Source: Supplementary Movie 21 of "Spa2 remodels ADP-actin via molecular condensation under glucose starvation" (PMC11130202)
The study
The authors ask how Spa2, a scaffold protein of the yeast polarisome, acts on actin in different nucleotide states, using living yeast and purified proteins.

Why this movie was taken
It is a cell-free test of an engineered protein, Spa2 residues 281-535 fused to a coiled-coil motif that forms trimers, made to examine the role of Spa2 valency. Left panel: ADP-actin alone. Right panel: ADP-actin plus the fusion ("+Spa2-281-535-tri"). Filming is by TIRF microscopy, which shows fluorescence close to the coverslip. The grey signal is actin (10% Oregon Green 488-labelled, 0.5% biotin-labelled, on a streptavidin-treated coverslip); the Spa2 fusion is not shown in a separate channel. Actin is purified from rabbit muscle. Concentrations are probably 3 µM actin and 5 µM fusion, as in a companion movie; this movie's full description was not available. Frames are 90 s apart; the printed clock (min:s) runs from 00:00 to 58:30, and whether 00:00 is the moment of mixing is not stated. The scale bar length is uncertain (2 µm in companion movies).

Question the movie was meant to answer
Does the trimer fusion change the amount or arrangement of ADP-actin filaments over about an hour, compared with actin alone?

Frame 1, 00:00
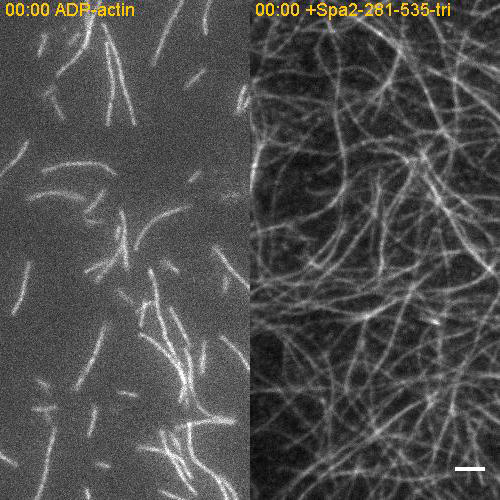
Actin monomers carrying ADP are assembling here without any cell. ADP-actin is known to polymerise poorly: it nucleates slowly, and its critical concentration is near 2 µM, so a probable 3 µM leaves little surplus for filaments. It also has no ATP hydrolysis to drive treadmilling, so filaments should simply grow towards a balance with monomer. In yeast, Spa2 scaffolds the polarisome at the growing bud tip, beside the formin Bni1. The engineered trimer could give each complex three copies of any actin-binding site in residues 281-535, so the test is whether valency promotes assembly, crosslinks filaments, or both.

The two reactions already differ. Actin alone has formed sparse, mostly short, separate filaments, with a few lying side by side or crossing. With the trimer, long filaments form a dense meshwork; brighter strands, probably bundles, merge and splay from shared junctions, as crosslinking would produce. Since filaments exist at 00:00, polymerisation began before filming, and the early steps are unseen. The density could reflect more nucleation, stabilised filaments, or filaments gathered to the coverslip, since TIRF misses those deeper in solution. Brightness cannot be compared safely between panels if their contrast was scaled separately.

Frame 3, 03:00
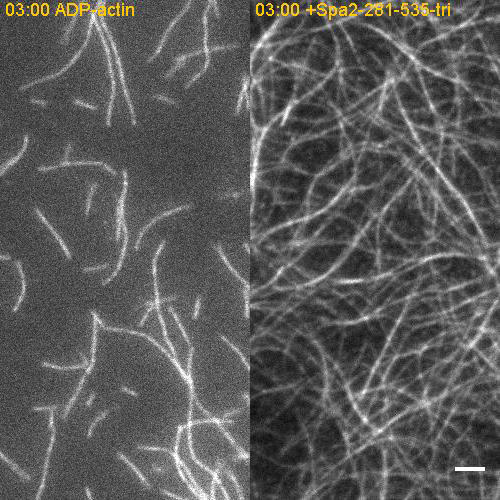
Actin alone is still above its critical concentration, so filaments are elongating slowly. Two central filaments lengthen step by step, each advancing one end while much of the filament stays in place. If the scale bar is 2 µm, they gain roughly 10–15 nm per second, about 4–6 subunits per second. That is close to what ADP-actin rate constants from other work predict at the fast-growing barbed end in 3 µM actin, so the growing ends are probably barbed. Several other filaments barely change length. Many short ones appear or vanish between frames, more likely diffusing in and out of the TIRF layer than nucleating and dissolving.

With the trimer, the meshwork is still gaining actin near the coverslip. Its gaps fill, the length of filament that can be traced rises by about a tenth, and the panel brightens by about a third since 00:00. Either filaments are still polymerising and nucleating, or more of them are being drawn down into the TIRF layer; the movie cannot separate these. The first bright strands multiply at the same time, as neighbours come to lie together. Strands shift sideways and junctions dissolve or relocate; no motor is listed, so thermal motion with reversible crosslinking could zip filaments together.

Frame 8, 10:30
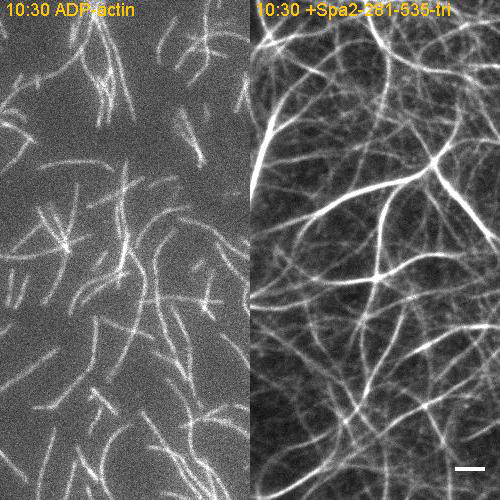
The trimer-treated filaments are now being gathered into bundles. From about 04:30 neighbouring strands merge along their length and forks between them shift as if zipping; by 09:00 thick bundles converge on one junction, from which a bright link to the bundle below has consolidated by 10:30. The fine mesh between them thins and its gaps widen while total actin near the coverslip stays nearly level, so existing filaments are probably being redistributed more than new polymer is being made. Each new crosslink would hold two filaments close enough for the next to form, a plausible route for a trivalent protein to bundle actin without a motor. The accompanying mesh depletion weakens the idea that strands merely drifted into view.

Actin alone gains more filaments, about 40% more traceable length than at 03:00, but no comparable coarsening, although its sparseness also limits encounters. A long central filament appears within one 90-second interval, far faster than the measured growth, so it must have landed from solution. A curved filament later loses its middle, through breakage or partial detachment.

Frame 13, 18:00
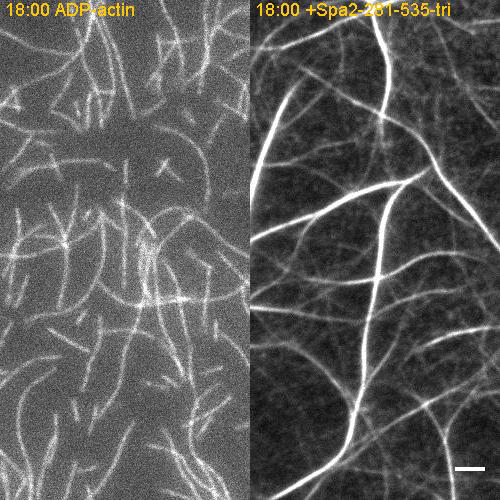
The trimer network is coarsening: a few bundles consolidate while the fine mesh around them thins, as expected if reversible crosslinks let filaments leave weak contacts and settle where more neighbours can hold them. The thickening spreads along one route. The bundle descending from the central fork becomes bright progressively further down until, by 18:00, it runs unbroken into the lower bundle. Not every bundle wins, since the strand crossing it dims.

The upper right junction is being remodelled: its upper side arms disappear, its link to the fork tapers, and its right-hand bundle becomes continuous with a strand from above. The length of thin filament falls by more than a third over this interval. Merging alone may not explain all of that loss; detachment from the TIRF layer, depolymerisation and bleaching could also contribute.

Actin alone keeps adding visible filaments, and one curved filament extends at its lower end, suggesting assembly continues. Several filaments lie loosely side by side near the centre, but no comparable thick bundles form, so crowding alone has not reproduced the trimer's effect.

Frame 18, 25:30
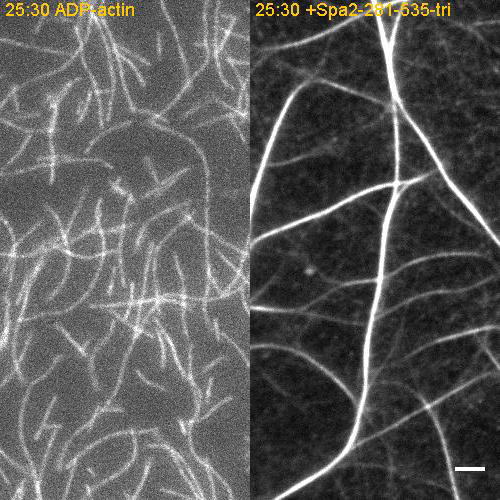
The trimer bundles are exchanging partners and straightening, probably because crosslinked filaments stiffen one another and weakly held contacts let go in favour of larger ones. Between 18:00 and 19:30 the right-hand bundle leaves the thin strand it curved into at its upper left, joins the thick bundle coming from above and pulls out nearly straight. Over the same interval a faint strand becomes a bright link from that thick bundle down to the central fork, so one bundle system now spans the field.

Two forks then close like zips. Where the link and the right-hand bundle part, their junction creeps downward by about a micrometre by 25:30 (if the bar is 2 µm). Higher up, a second strand appears from above at 21:00 and thickens, leaving a separate Y that soon stops moving. The left bundle arches through a thinner strand towards the lower junction, and the fine mesh thins further. Straightening and closure without a motor fit crosslink adhesion and relaxing bending strain.

Actin alone gains more filaments and overlaps, still without thick bundles. Its long curved filament suddenly reaches about 7 µm further by 21:00, too fast for monomer addition at the earlier rate. End-to-end annealing or overlap with a neighbour is more likely.

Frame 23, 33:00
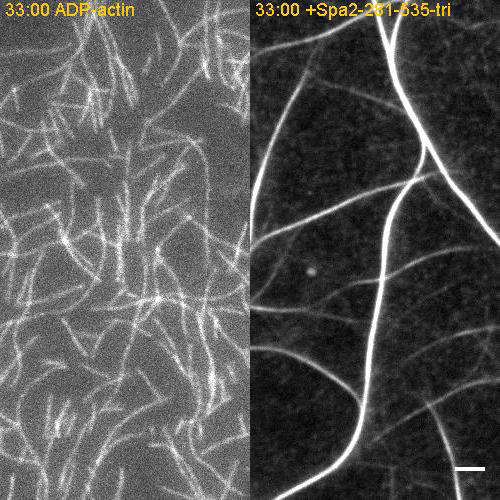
The trimer bundles are zippering together, with crosslinking apparently strong enough to bend actin rather than only straighten it. The junction between the central link and the right-hand bundle, which had been creeping, travels about 3 µm down the right-hand bundle between 25:30 and 30:00 (if the bar is 2 µm), then stops. It drags the once nearly straight link into a hook. Each new contact probably releases binding energy, while bending and tension in the link increasingly oppose further closure, so zippering could produce pulling force without a motor. This weakens strain relaxation as the only driver of the earlier remodelling.

The left bundle loosens its arch: from 27:00 it runs straighter towards the upper strand through a faint extension, while its former arm thins but still crosses its tip. The bundle running left from the central fork dims by about a fifth, so not every thick bundle keeps its filaments near the coverslip. Other side strands dim or lose their visible attachment, through release, detachment from the TIRF layer or bleaching.

Actin alone becomes only slightly more crowded and its total signal levels off from about 27:00, perhaps because monomer is nearing its critical concentration. Loose side-by-side groups shift and brighten locally, but no comparable zippering or thick bundles appear.

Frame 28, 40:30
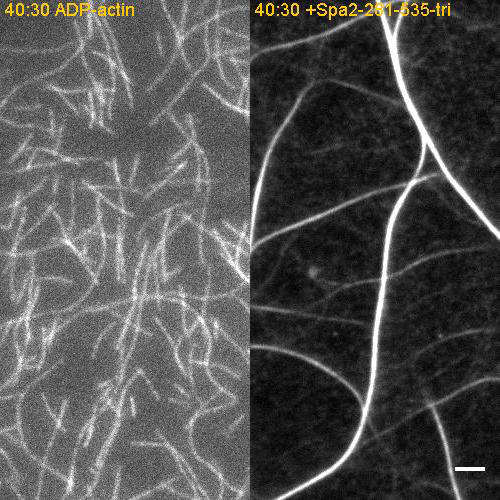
The trimer network has almost stopped coarsening. The Y-junction, the hooked link and the right-hand bundle hold nearly the same positions throughout, so further zippering is probably balanced by bending and tension, or the contacts are too numerous to release together. Thinner connections remain changeable. The left bundle's tip meets two weak partners at once, a faint extension to the upper strand and a thin arm crossing to the right-hand bundle. By 40:30 the extension has weakened and the tip bends into the arm, so the bundle bows. The bundle running left from the central fork goes on dimming while the lower left one holds its brightness, so bleaching alone does not explain the loss; filaments may be leaving it or lifting from the coverslip.

Actin alone shows no clear further gain in filaments, perhaps approaching balance with monomer. A bright side-by-side group near the lower right disperses by 37:30, while other filaments gather along the long central one by 40:30. These groups form and come apart, whereas the trimer's main bundles persist, which supports crosslinking as the stabiliser.

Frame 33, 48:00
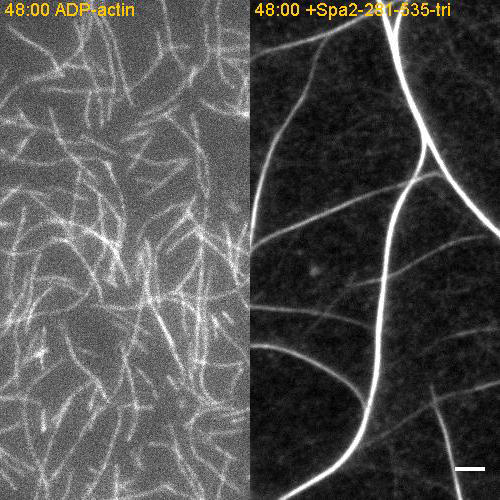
The trimer's central and right-hand bundles are now mechanically settled, while its weaker links still exchange partners. The Y-junction, hooked link and right-hand bundle keep the same positions, so numerous crosslinks probably hold them even if each one is reversible. The left bundle, by contrast, bends into the faint right-going arm through 45:00, with only a trace of its upper extension; from 46:30 that extension brightens and the arm disappears, leaving the bundle running to the upper strand with a kink. A tip held by few crosslinks could change partner this way as contacts let go together, though movement in and out of the TIRF layer could look similar. The left bundle also dims over this interval. Other thin strands shorten or fade, through release, detachment from the TIRF layer or bleaching.

Actin alone shows no clear net gain, but its filaments remain mobile. The group gathered along the central long filament disperses by 45:00, and by 46:30 a bright strand runs from the same crossing toward the lower right. Filaments there have probably pivoted or overlapped anew, since growth at the earlier rate is too slow. The curved filament crossing them stays largely in place, perhaps tethered through biotin, so surface anchoring alone does not produce bundles.

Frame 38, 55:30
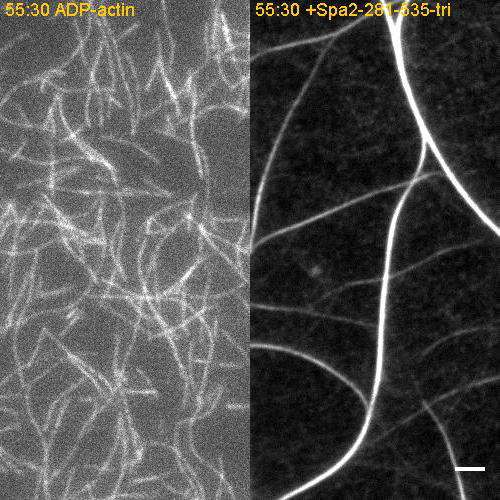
The trimer's central and right-hand bundles have reached a mechanical standstill, and remodelling is now confined to thin links, where few crosslinks probably need to let go at once. The Y-junction, hooked link and right-hand bundle stay in place. The left bundle holds the upper strand throughout and its kinked upper part straightens, as a slender bundle free to flex between two attachments would. Its former right-going arm is essentially gone, with only a faint arched line near that place at 54:00. The left bundle keeps dimming, so filaments are probably still leaving it or the TIRF layer, with bleaching a possible share. Near the lower right, a strand's end that projected past a crossing fades, and the strand bends at that crossing. A thin strand left of the central bundle curves down toward its neighbour, possibly a new contact.

Actin alone shows no clear net gain, consistent with near-balance between filaments and monomer. A bright group at the left edge at 54:00 loosens by 55:30, while filaments align elsewhere, so its contacts remain transient without the trimer.

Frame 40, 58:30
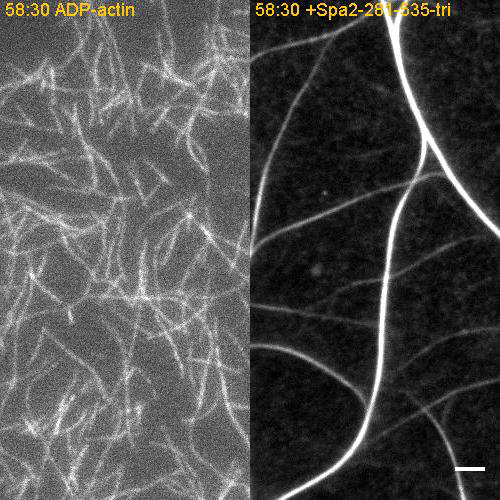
The trimer-bundled actin ends the hour in a state that is stable mechanically but still mobile at its edges. The Y-junction, hooked link and right-hand bundle do not visibly move, while thin strands keep fluctuating. Near the lower right, the strand end that had faded is visible again beyond its crossing, and a faint strand above it now reaches further toward the central bundle. Return of that end favours movement out of and back into the TIRF layer over depolymerisation or bleaching. The left bundle keeps its upper attachment, but its upper part kinks again, so this slender bundle is still flexing.

Actin alone shows no clear net gain. A bright group at the lower right at 57:00 disperses by 58:30, while an angular filament nearby stays put, perhaps biotin-tethered. Overall, the trimer clearly changes filament arrangement, from transient overlaps to lasting bundles, probably by multivalent crosslinking. In a companion movie from the same study, unfused Spa2-281-535 with ADP-actin keeps a dense mesh for an hour without such bundles, which supports a role for valency, though not for exactly three copies. Whether the trimer raises total polymer remains unresolved in this movie.

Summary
ADP-actin polymerises slowly because little monomer exceeds its critical concentration. Actin alone began with sparse filaments at 00:00, elongated at roughly 10–15 nm per second at apparent barbed ends (if the bar is 2 µm), and levelled off from about 27:00 at two to three times the starting filament length. Its side-by-side groups kept forming and dispersing.

With the Spa2 trimer, a dense meshwork already existed at 00:00 and still gained actin near the coverslip for several minutes. Neighbouring filaments merged into bundles from about 04:30, and the fine mesh thinned as a few bundles became long and thick. This fits reversible, multivalent crosslinks that release weak contacts and accumulate where filaments align. Between 18:00 and 19:30 the right-hand bundle changed partner and straightened. Its junction with the central link then crept downward, zippered about 3 µm between 25:30 and 30:00, bent the link into a hook and stopped. The central and right-hand bundles stayed almost still to 58:30, probably because many crosslinks cannot release together and bending resists further closure. Thin links continued to detach, reattach or fluctuate, and two bundles on the left dimmed steadily.

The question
The movie answers this partly. Arrangement changes clearly: the trimer panel goes from meshwork (00:00) through merging bundles (10:30) to a few lasting bundles (33:00 to 58:30), whereas actin alone forms only transient overlaps, even when crowded (33:00, 48:00, 58:30). Amount is unresolved. Far more filament is visible with the trimer at 00:00 and it increases at first, which suggests earlier or greater assembly, or more filament held near the coverslip. Later, bundles hide filament number, TIRF misses deeper polymer and the panels' contrast may differ. Each condition is one field.

Two companion movies from the same study help. One shows ADP-actin starting from almost no filaments: over 10 minutes the trimer gives the most filament, unfused Spa2-281-535 less and actin alone least, which favours more assembly. In the other, 5 µM unfused Spa2-281-535 makes a dense mesh but no thick bundles in an hour. Density therefore does not need trimerisation, whereas thick bundling by this fragment probably needs more than its native valency. Those are separate experiments, and no dimer was seen.

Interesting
1. Crosslinking may pull actin without a motor. The junction's advance and the hooked link (25:30 to 30:00) suggest adhesion energy working against bending. Other crosslinkers can do this: anillin slides actin filaments to increase their overlap and generates tens of piconewtons [PMC8319318]. Moderately sure. Vary the fusion concentration or salt, and measure force with optically trapped filaments.

2. Unbundled filaments fall by about four fifths from their peak with the trimer by 33:00, while actin alone grows denser. They were probably recruited into bundles, but detachment, depolymerisation or bleaching could contribute; individual filaments in actin alone also lose about a third of their contrast, so some bleaching is likely. The loss is clear, the cause less so. Use confocal stacks, sedimentation at several times, reduced exposure and two-colour filaments to track recruitment.

3. Bundle stability appears to depend on contact number. The bundle running left from the central fork loses about half its signal after 22:30 while the lower left one does not, and the left bundle's tip trades a thin arm for an upper attachment at 46:30; the central and right-hand bundles hardly move. Few crosslinks could release together at a thin contact, though out-of-plane movement could mimic this. Tentative. Image labelled trimer at faster frame rates, measure its exchange by photobleaching, then wash out free trimer and compare thin with thick contacts.

